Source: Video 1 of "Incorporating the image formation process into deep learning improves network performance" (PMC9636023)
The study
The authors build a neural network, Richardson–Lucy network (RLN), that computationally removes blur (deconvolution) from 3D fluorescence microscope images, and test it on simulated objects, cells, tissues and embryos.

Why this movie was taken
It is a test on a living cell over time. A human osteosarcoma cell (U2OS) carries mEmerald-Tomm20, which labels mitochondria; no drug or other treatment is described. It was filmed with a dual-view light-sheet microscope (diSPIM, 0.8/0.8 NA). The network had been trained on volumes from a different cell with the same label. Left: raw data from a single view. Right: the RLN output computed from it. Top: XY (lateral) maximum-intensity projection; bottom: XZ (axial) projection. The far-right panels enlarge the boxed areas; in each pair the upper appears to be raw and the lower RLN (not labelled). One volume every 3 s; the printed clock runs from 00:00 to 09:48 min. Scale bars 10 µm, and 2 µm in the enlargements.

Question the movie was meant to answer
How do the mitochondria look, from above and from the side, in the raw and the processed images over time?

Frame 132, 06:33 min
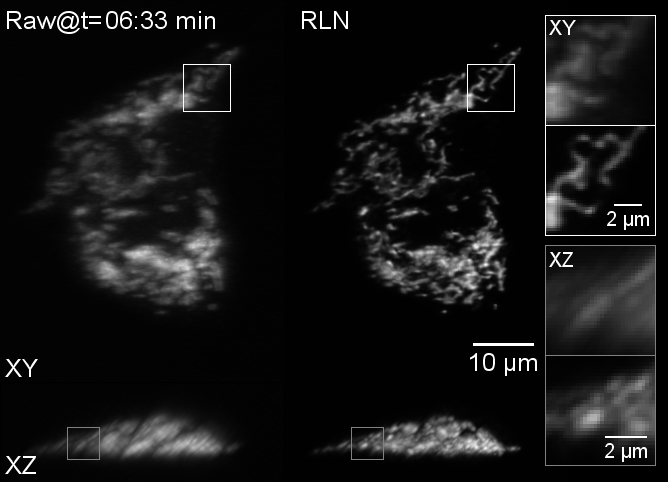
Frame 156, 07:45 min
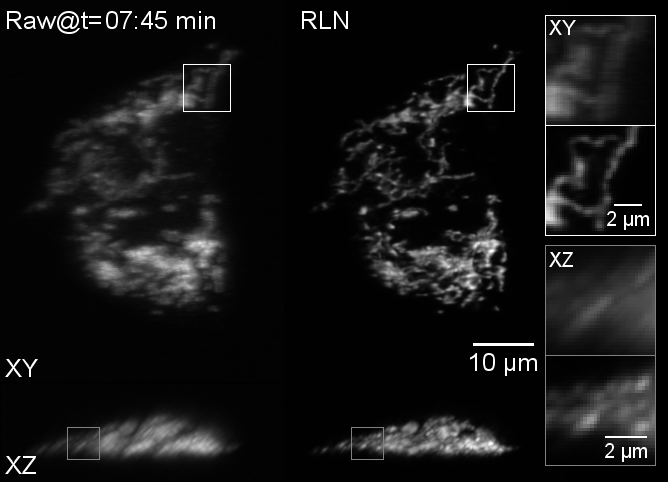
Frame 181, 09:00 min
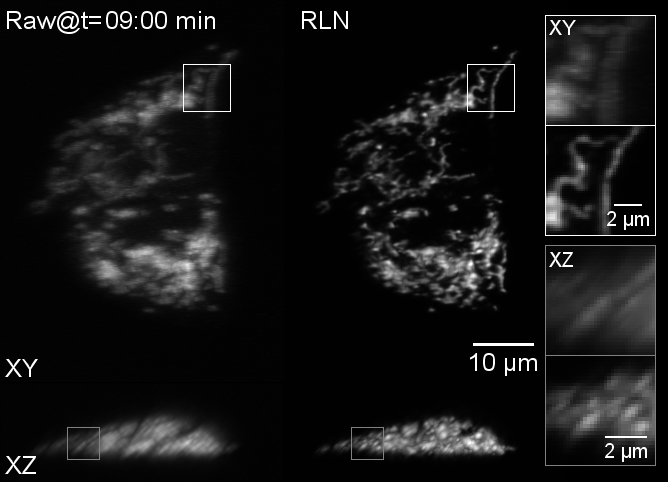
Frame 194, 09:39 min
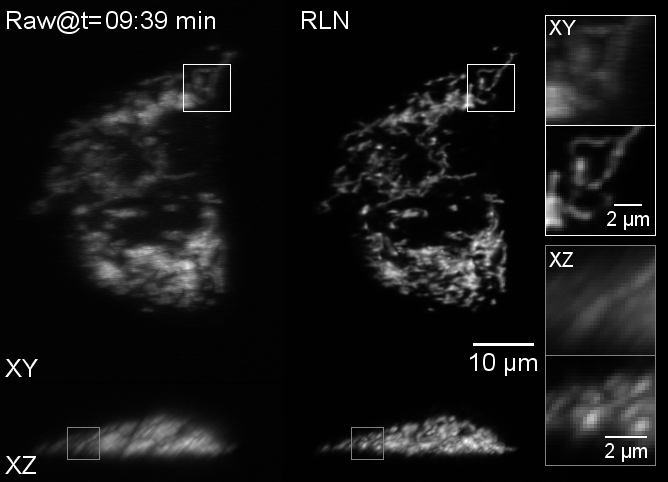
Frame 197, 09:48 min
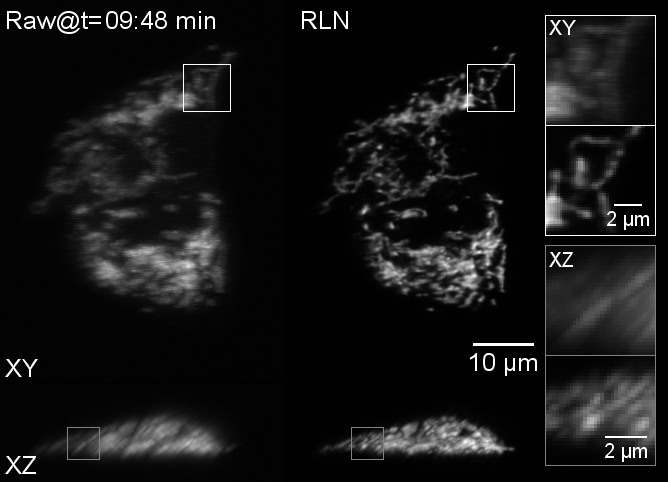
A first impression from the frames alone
Inward runs become more frequent when the tubule switches to a new path. Seen, as tracked in the notes: the first three long runs end near 01:24, 04:30 and 06:51, so they are minutes apart. Later long or short runs end near 07:33, 08:15, 08:51 and 09:48, only about 35-60 s apart. The faster rhythm starts when the tubule stops ending at the kinked process and passes beside it toward the side branch. Established: mitochondria can engage opposing motors and pause when tethered. Inference: the earlier contact with the kinked process may have acted as a brake, and losing it may have turned rare pulls into a tug-of-war oscillation. The change from stop-and-hold to repeated cycling was not pointed out in the notes. It rests on one tubule and seven runs of unequal size.

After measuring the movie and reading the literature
Mitochondrial tubule pulled repeatedly: fast out, slow back
One thin mitochondrial tubule at the edge of one living cell shoots inward quickly and mostly creeps back slowly, seven times in ten minutes; the later pulls come closer together, but seven events in one tubule cannot show a true change of rhythm, and release from a neighbour explains it poorly.

Seven events in one tubule of one cell cannot establish a change of rhythm, and the tests that would show the cause (labelled microtubules, motor or tether inhibition, other tubules) cannot be run on this movie.

What is seen is clear. At the thin upper corner of the cell, one slender mitochondrial tubule shoots toward the interior seven times and draws back between. I followed its inner end in the larger panel, in raw and network-processed images. The raw data show the same sawtooth, drift is at most 0.15 um and no frames are repeated.

Runs begin near frames 22, 87, 134, 149, 165, 175 and 194, separated by 192, 141, 45, 48, 30 and 57 s. The first reader's times are correct. Speeds are 0.16-0.29 um/s. The first three runs cover 2.6-3.2 um, the last four 0.9-1.7 um (p=0.057). Return averages 0.3-4 um/min, but includes a few backward steps as fast as the runs. Two of seven runs include clear inward sliding of the outer end; the others are mainly lengthening. No run of 0.5 um was detected between the first three, although motion hidden behind the kinked process cannot be excluded.

The late clustering is visible but not significant: change point p=0.28, shuffled intervals p=0.13.

The proposed cause, release from a brake, fits poorly. In the first long interval the tip was clear of the kinked process for 117-165 s, whichever threshold is used, and made no run until frame 87. Only the second long interval was spent against it. Later the tip met the side branch before runs four and five, and the tubule touched the foot of the kinked process near run seven. A caution cuts both ways: late separation from the kinked process depends on the threshold, and projections cannot prove contact. Tug-of-war is untested.

The source paper uses the movie only to show image quality. Repeated extension and retraction of peripheral mitochondrial tubules is established, and mitochondria can extend with growing microtubule tips in U2OS cells. What remains as new is one tubule's timing across a path change, a lead and not a result. The one other free tip traced in this cell was static; a wider screen was inconclusive.

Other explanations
1. Reader's brake-then-tug-of-war (about 10%). For: the one quiet bout against the kinked process (frames 90-133; gap of 0.4 um or more in 0-1 of 45 frames) is followed by faster cycling. Against: in the earlier quiet bout (29-88) the tip is clear of that process in 39-55 of 60 frames at every threshold tried (117-165 s), with no run until 87. So 1 of 2 long intervals was spent mostly free. Also, the tip meets the side branch just before runs 4 and 5 and the tubule touches the kinked foot near run 7: contact and cycling coexist. Caveat: in 134-189 the gap depends on threshold (0-2 of 56 frames at the strictest two, 37-52 at the looser), so 'free' is not cleanly established late either; projected images cannot prove contact. Decisive tests not possible here: motor or tether inhibition, labelled microtubules.
2. Microtubule-tip tracking (about 30% as puller; compatible with the main explanation). For: speed in the known growth range; such extension is reported in U2OS. Against: mean returns slower than known microtubule shrinkage; the few fast steps would fit. Untested.
3. Sliding of the whole tubule (partial). For: the outer end moves inward 0.46 um in run 1 and 0.78 um in run 3 (noise about 0.15). Against: -0.03 to 0.28 um in the other five, so 2 of 7 runs include clear sliding.
4. Straightening of slack (below 15% as sole cause). For: bends before runs 4-6, straightness rising 0.92 to 0.97 in run 6. Against: contour also grows (not fully independent).
5. Network or stage artefact (below 2%): same steps in raw, negligible drift.

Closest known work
Nearest opened: PMC10215794, review stating that mitochondrial tubules rapidly extend and retract, KIF5B- and microtubule-dependent, and that the peripheral network forms by repeatedly pulling tubules out. Same: repeated pulling at the periphery. Left as new: only the timing series of one tubule across a path change, not statistically secure.
PMC7478960 (opened): KIF5B-driven tubulation in Cos-7 with Tom20-GFP, mostly at ER contacts; no repeated-run timing of one tubule in the passages read.
PMC10998583 (opened): force-pulled tubules in COS-7 and U2OS are retrieved or severed; its focus is fission.
PMC4538849 (opened): U2OS mitochondria extend with growing microtubule tips; alternative puller.
PMC7090928 (opened): reconstituted membrane tubes occasionally retract and extend again; in vitro.
PMC6013701 (opened): rod-like mitochondria shorten during retrograde runs; different geometry.
The original 2015 dynamic-tubulation paper was not found by search and not read.

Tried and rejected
Rate-change tests: none significant. Run length early against late: p=0.057. Contact gap at five thresholds: early freedom robust, late freedom threshold-dependent. Raw step-fit tip finder fails with no tubule in the path and near the side branch; hits discarded. Rejected as sole cause: drift, duplicated frames, brightness jumps, straightening, sliding (present in 2 of 7). Pixel screen for other cycling tubules inconclusive. Measured in the larger panel because the tip leaves the enlargement.

